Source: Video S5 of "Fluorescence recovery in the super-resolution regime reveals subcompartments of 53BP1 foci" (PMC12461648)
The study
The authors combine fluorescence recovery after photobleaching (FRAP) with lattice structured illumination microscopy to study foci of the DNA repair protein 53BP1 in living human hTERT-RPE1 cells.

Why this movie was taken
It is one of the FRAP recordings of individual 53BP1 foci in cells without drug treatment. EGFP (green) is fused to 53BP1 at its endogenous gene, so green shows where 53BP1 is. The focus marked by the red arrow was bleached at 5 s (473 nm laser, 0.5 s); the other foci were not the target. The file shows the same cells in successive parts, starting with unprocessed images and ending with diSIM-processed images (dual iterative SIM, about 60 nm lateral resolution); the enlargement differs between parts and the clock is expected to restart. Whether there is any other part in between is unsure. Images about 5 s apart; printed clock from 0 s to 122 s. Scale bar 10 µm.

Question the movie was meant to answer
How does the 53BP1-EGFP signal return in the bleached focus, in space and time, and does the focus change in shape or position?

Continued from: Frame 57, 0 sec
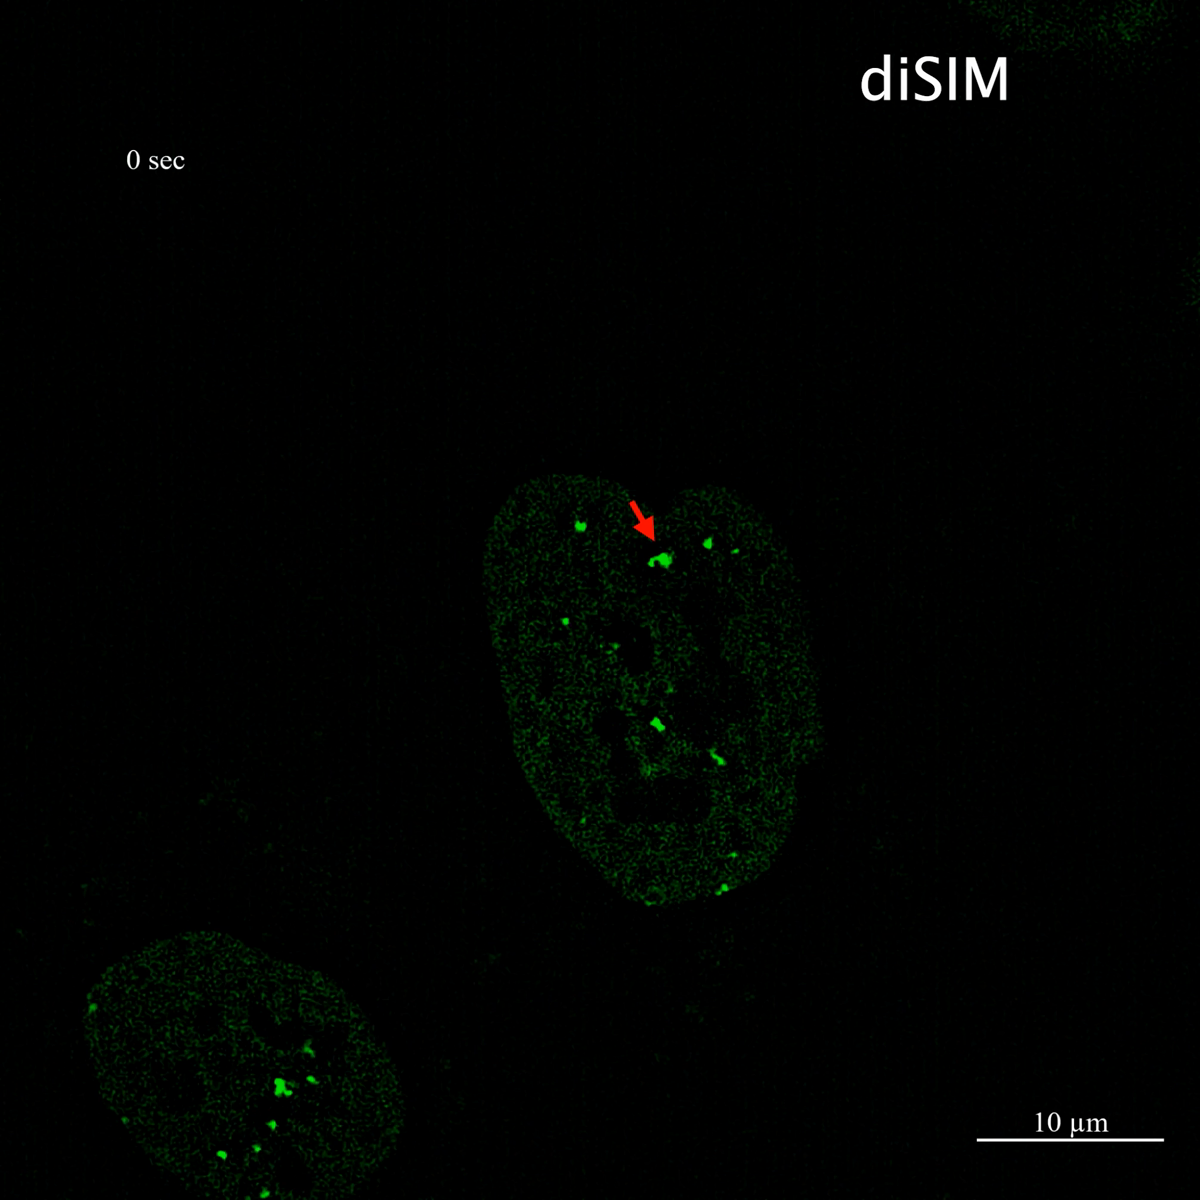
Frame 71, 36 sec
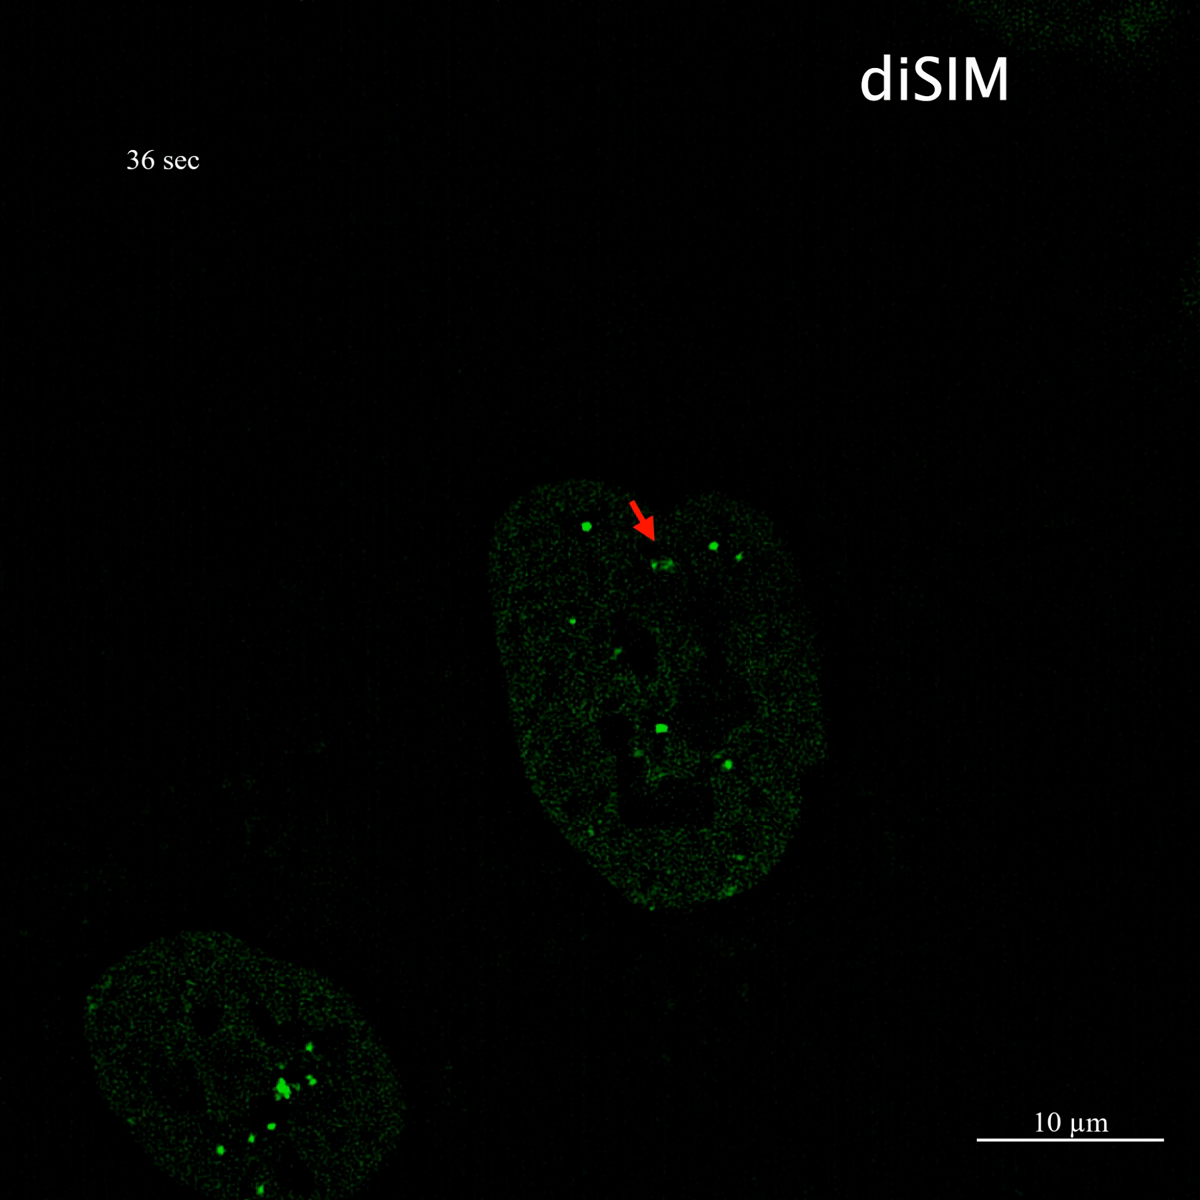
53BP1 is reoccupying both parts of the bleached focus, but the small lobe refills proportionally faster than the broad body. The focus is lost by 5 s, faint signal may be present at 10 s, and at 15 s both parts show. From 20 s the lobe stands out: in the unprocessed signal it has regained nearly half of its starting brightness by 25–36 s, against about a fifth for the body. By 36 s the lobe is a compact spot beside a dim, patchy, perhaps hollow-looking body.

Both parts appear together, so 53BP1 is not simply creeping across from one edge; nucleoplasmic molecules are binding throughout a surviving scaffold. Their different pace, after equally complete bleaching, suggests subregions with different exchange. The body may hold 53BP1 longer, or it may simply have more sites to refill. Tilt could add to the difference, and reconstruction of such weak signal can exaggerate patchiness.

The elongated unbleached focus low in the same nucleus becomes compact by 10 s, so foci can change outline without being bleached, by chromatin motion or tilt. Most foci shift about 0.3 µm with the nucleus.

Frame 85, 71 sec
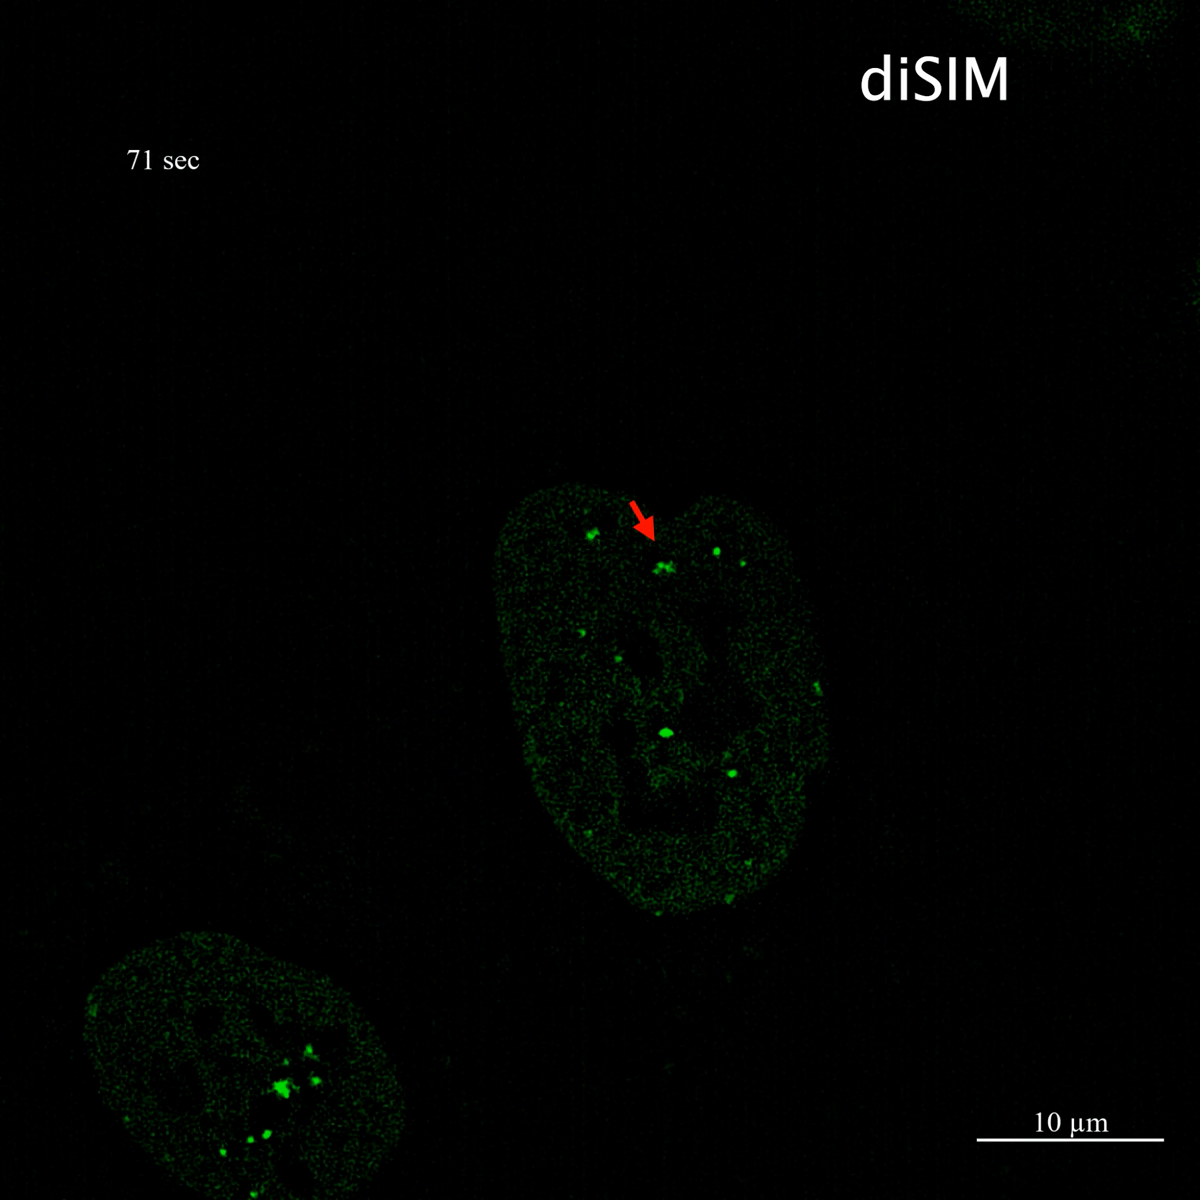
53BP1 keeps loading onto several parts of the bleached focus, and by 71 s the target is brighter than at 36 s, with a few adjoining patches in a rough arch about 1 µm across. The compact wedge I described at 71 s in the raw images was therefore probably these patches blurred together. The fine pattern fluctuates, but its balance shifts: the lobe led at 36 s, and by 71 s the body contains the brightest patch. The slower-filling body is therefore gaining on a lobe that had already recovered much of its signal, consistent with sites of different exchange rate in a surviving scaffold.

Unbleached foci also change shape: the left-shoulder focus goes from a round spot to an irregular, lobed one, so its earlier "dimming" was at least partly spreading or tilt, and the brightest mid-nuclear focus changes outline repeatedly. Reshaping therefore need not result from bleaching.

Motion is not purely whole-nucleus drift. The nucleus shifts about 0.3 µm, the target roughly 0.2 µm and foci on the left 0.5–0.8 µm, suggesting rotation, deformation or local chromatin movement. The right-edge focus again becomes clear at 66–71 s, which a change in tilt or height could explain.

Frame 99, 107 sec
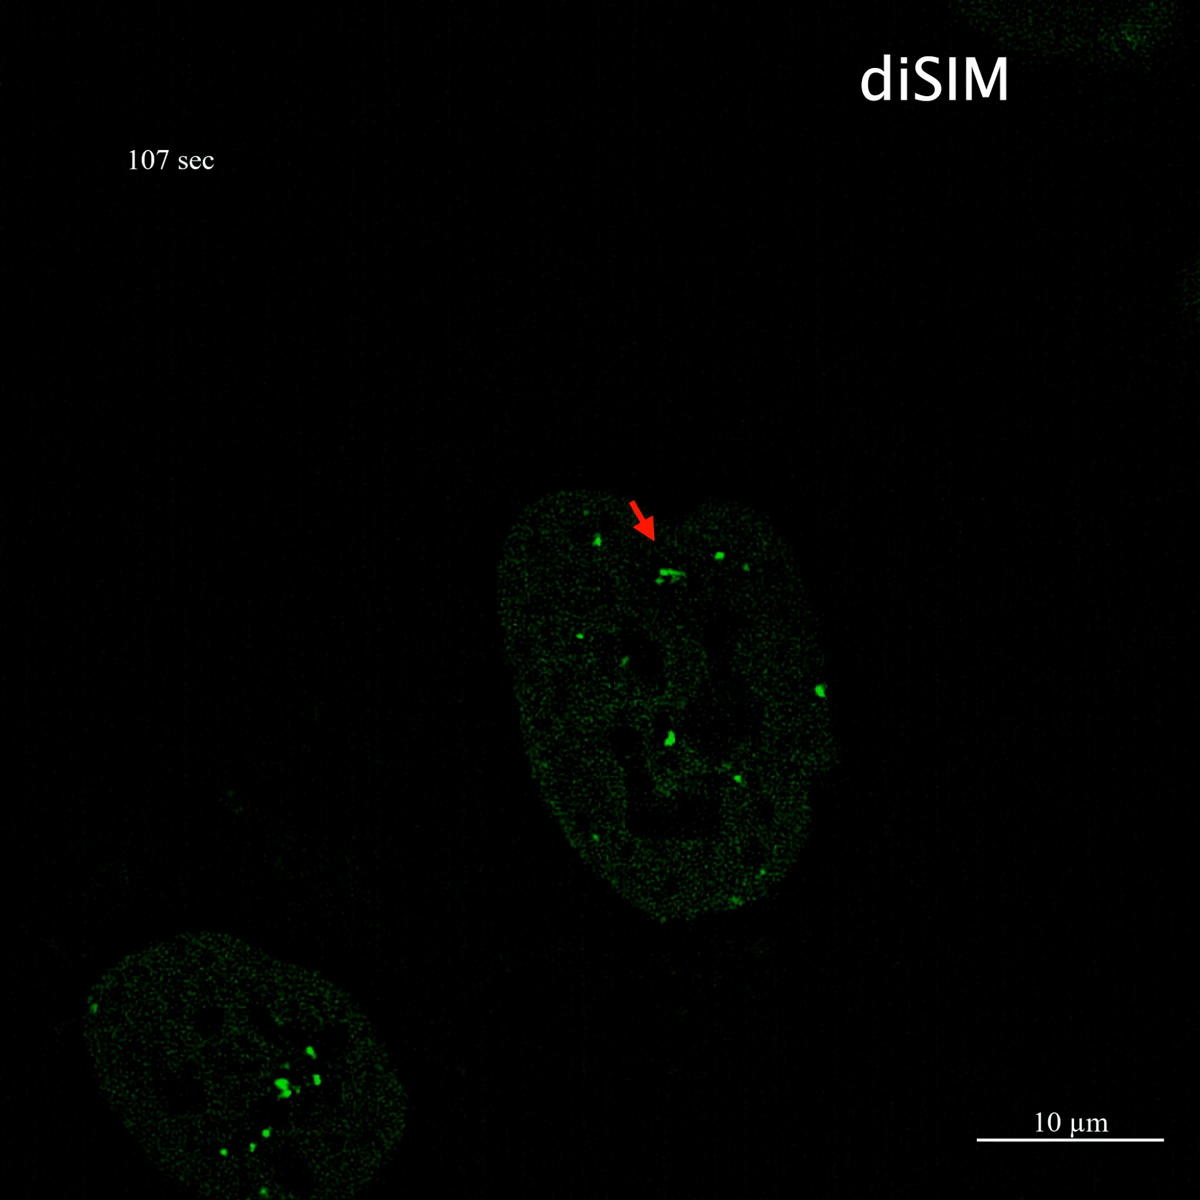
53BP1 keeps refilling the bleached focus, and its returning molecules now trace a nearly continuous structure. The separate patches of 71 s give way by 87 to 92 s to a curved band, which at 107 s spans about 1.5 µm with a small spot at its left end. The new signal strengthens along the band rather than spreading from one end, supporting exchange throughout connected chromatin. Sites may simply be filling enough to become visible, but reconstruction can exaggerate continuity as signal rises. The band looks slightly longer and flatter than the pre-bleach body and lobe, which spanned about 1.3 µm, so the surviving scaffold may also have stretched or tilted.

Unbleached foci again reshape: the left-shoulder focus almost fades at 87 s, then returns compact, and the brightest mid-nuclear focus becomes elongated by 107 s. The right-edge focus strengthens while one at lower right weakens, favouring tilt or height change. The target shifts about 0.45 µm, matching the nucleus as a whole and within the range of its neighbours (about 0.25–0.45 µm), so it shows no clear movement of its own.

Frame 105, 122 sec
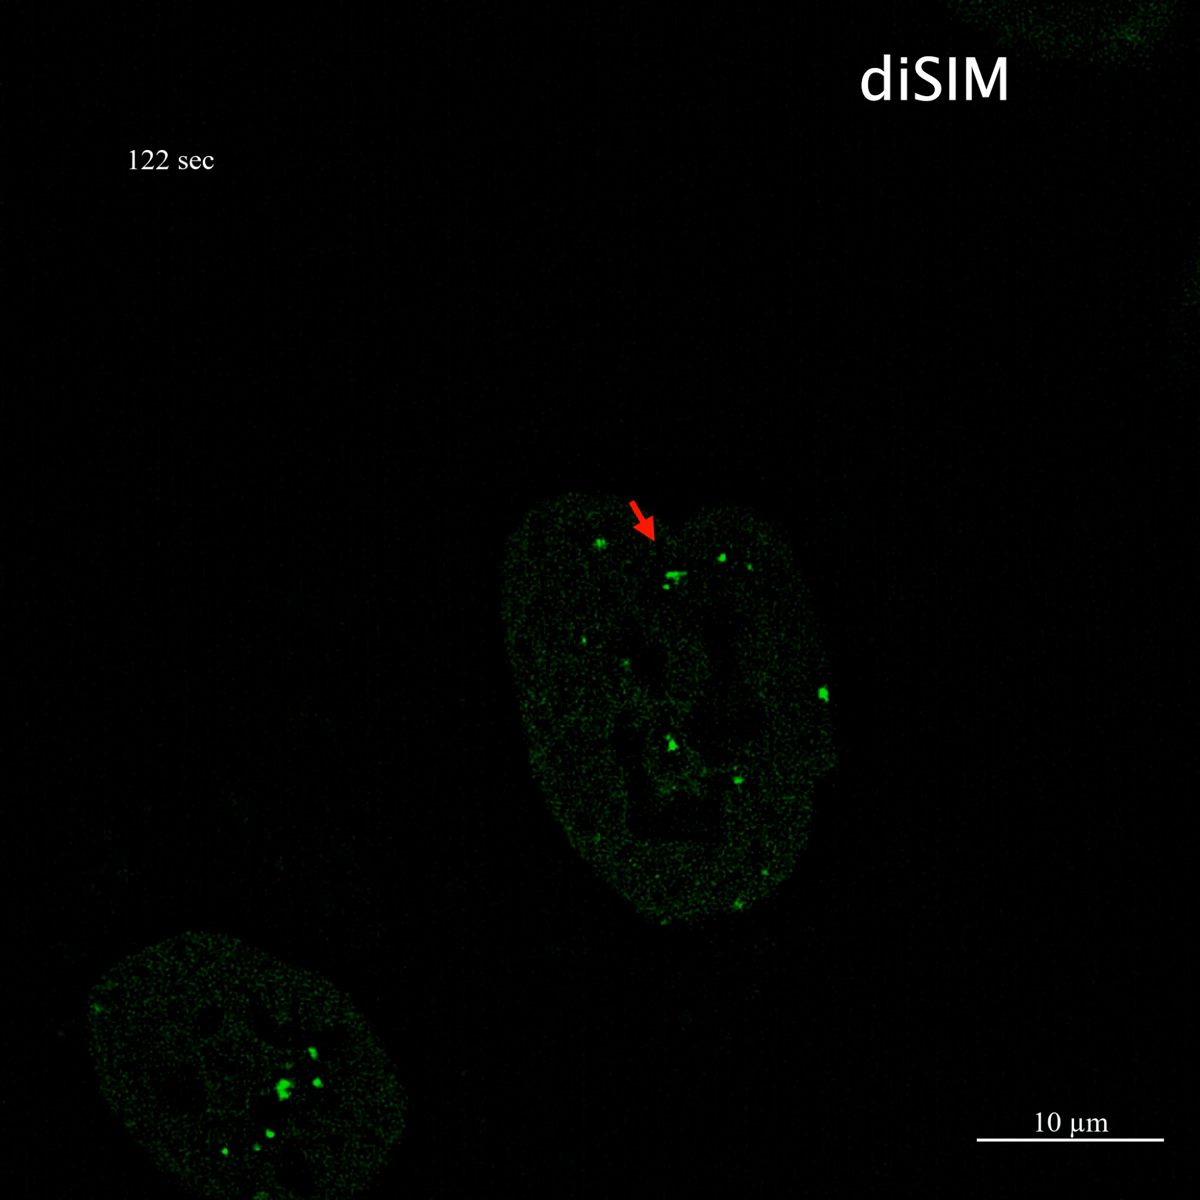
By the end of the processed recording, 53BP1 occupies both main parts of the target focus again, with little obvious gain in signal over these 15 s. The outline keeps fluctuating: the band at 107 s becomes patchier at 112 s and arched at 117 s. By 122 s it is a compact body with a small separate spot beside it, broadly recalling the pre-bleach body and lobe but without a visible bridge.

This return toward the old layout weakens my 107 s suggestion of lasting stretch. Reversible chromatin motion, tilt or noise in a weak reconstruction fits better. The unbleached mid-nuclear focus likewise goes from elongated to round to roughly triangular, so bleaching is not needed for such change.

The target and its neighbours shift together by about 0.2–0.3 µm, so its motion here is mostly nuclear. Exchange on a persistent scaffold remains the best explanation; whether some 53BP1 is stably held needs corrected intensities.

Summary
In these undrugged nuclei, 53BP1 is shared between a diffuse nucleoplasmic pool and foci, where in other work it binds ubiquitinated, methylated histones near DNA breaks (PMC7666136). Bleaching darkens the target focus, and the haze for 2–3 µm around it, by 5 s without removing protein, so returning signal mainly reports unbleached molecules exchanging in. A trace is back at 10 s and both lobe and body show at 15 s. The small lobe leads from 20 to 36 s and the body then gains on it. The focus is an arch of patches at 71 s, a nearly continuous band at 107 s, and a compact body with a separate spot at 122 s. Refilling near the original layout suggests that the chromatin scaffold persists while 53BP1 turns over at different paces within it. Meanwhile the central nucleus drifts about 1.1 µm and unbleached foci also change outline, while the second nucleus barely moves. The diSIM part replays the same recording and does not show later recovery.

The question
The movie answers partly. In time, the excess over the haze is about 15% of its starting value at 15 s, 31% at 36 s, 40% at 71 s and 52% at 107 and 122 s. Correcting for the 10% fade of the nucleus gives about 58% at the end, with a half-time near 30 s. Unbleached foci in that nucleus lose up to a third or more, so loss of focus could make the recovery look too low, and an immobile fraction remains uncertain. In space, return is uneven: the lobe regains nearly half of its starting brightness by 25–36 s, the body about a fifth, although both were fully bleached. The focus does change outline, but so do unbleached foci, so the change cannot be assigned to bleaching or to remodelling. Between 0 and 122 s it moves about 1.1 µm, like the nucleus (1.1 µm) and its neighbours (1.1–1.6 µm), so its displacement is nuclear.

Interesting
First, lobe and body differ in pace, whereas a compact focus in another recording of this study regained most of its signal with no steady side bias. Subregions with different 53BP1 binding are plausible; a smaller lobe needing fewer molecules, or tilt, could also contribute. I am fairly sure of the difference in this one focus, less of its cause. Bleaching lobe and body separately would test it.

Second, two small foci low in the second nucleus go from 1.5 µm apart at 0 s to 0.9 µm at 71 s, and stay near 1 µm at 122 s, though that nucleus is nearly still. One wanders about 0.6 µm and returns to its start, while the other ends about 0.5 µm away. Local chromatin movement could bring damaged sites together, as in reported clustering (PMC10620078), but this is projection only; 3D tracking against undamaged loci would test it.

Third, a focus at the central nucleus's right edge emerges from about 56–61 s and brightens until 122 s while other foci there fade. Entry into the focal plane is likelier than fresh 53BP1 recruitment. Fast z-stacks with a second damage marker would separate them.

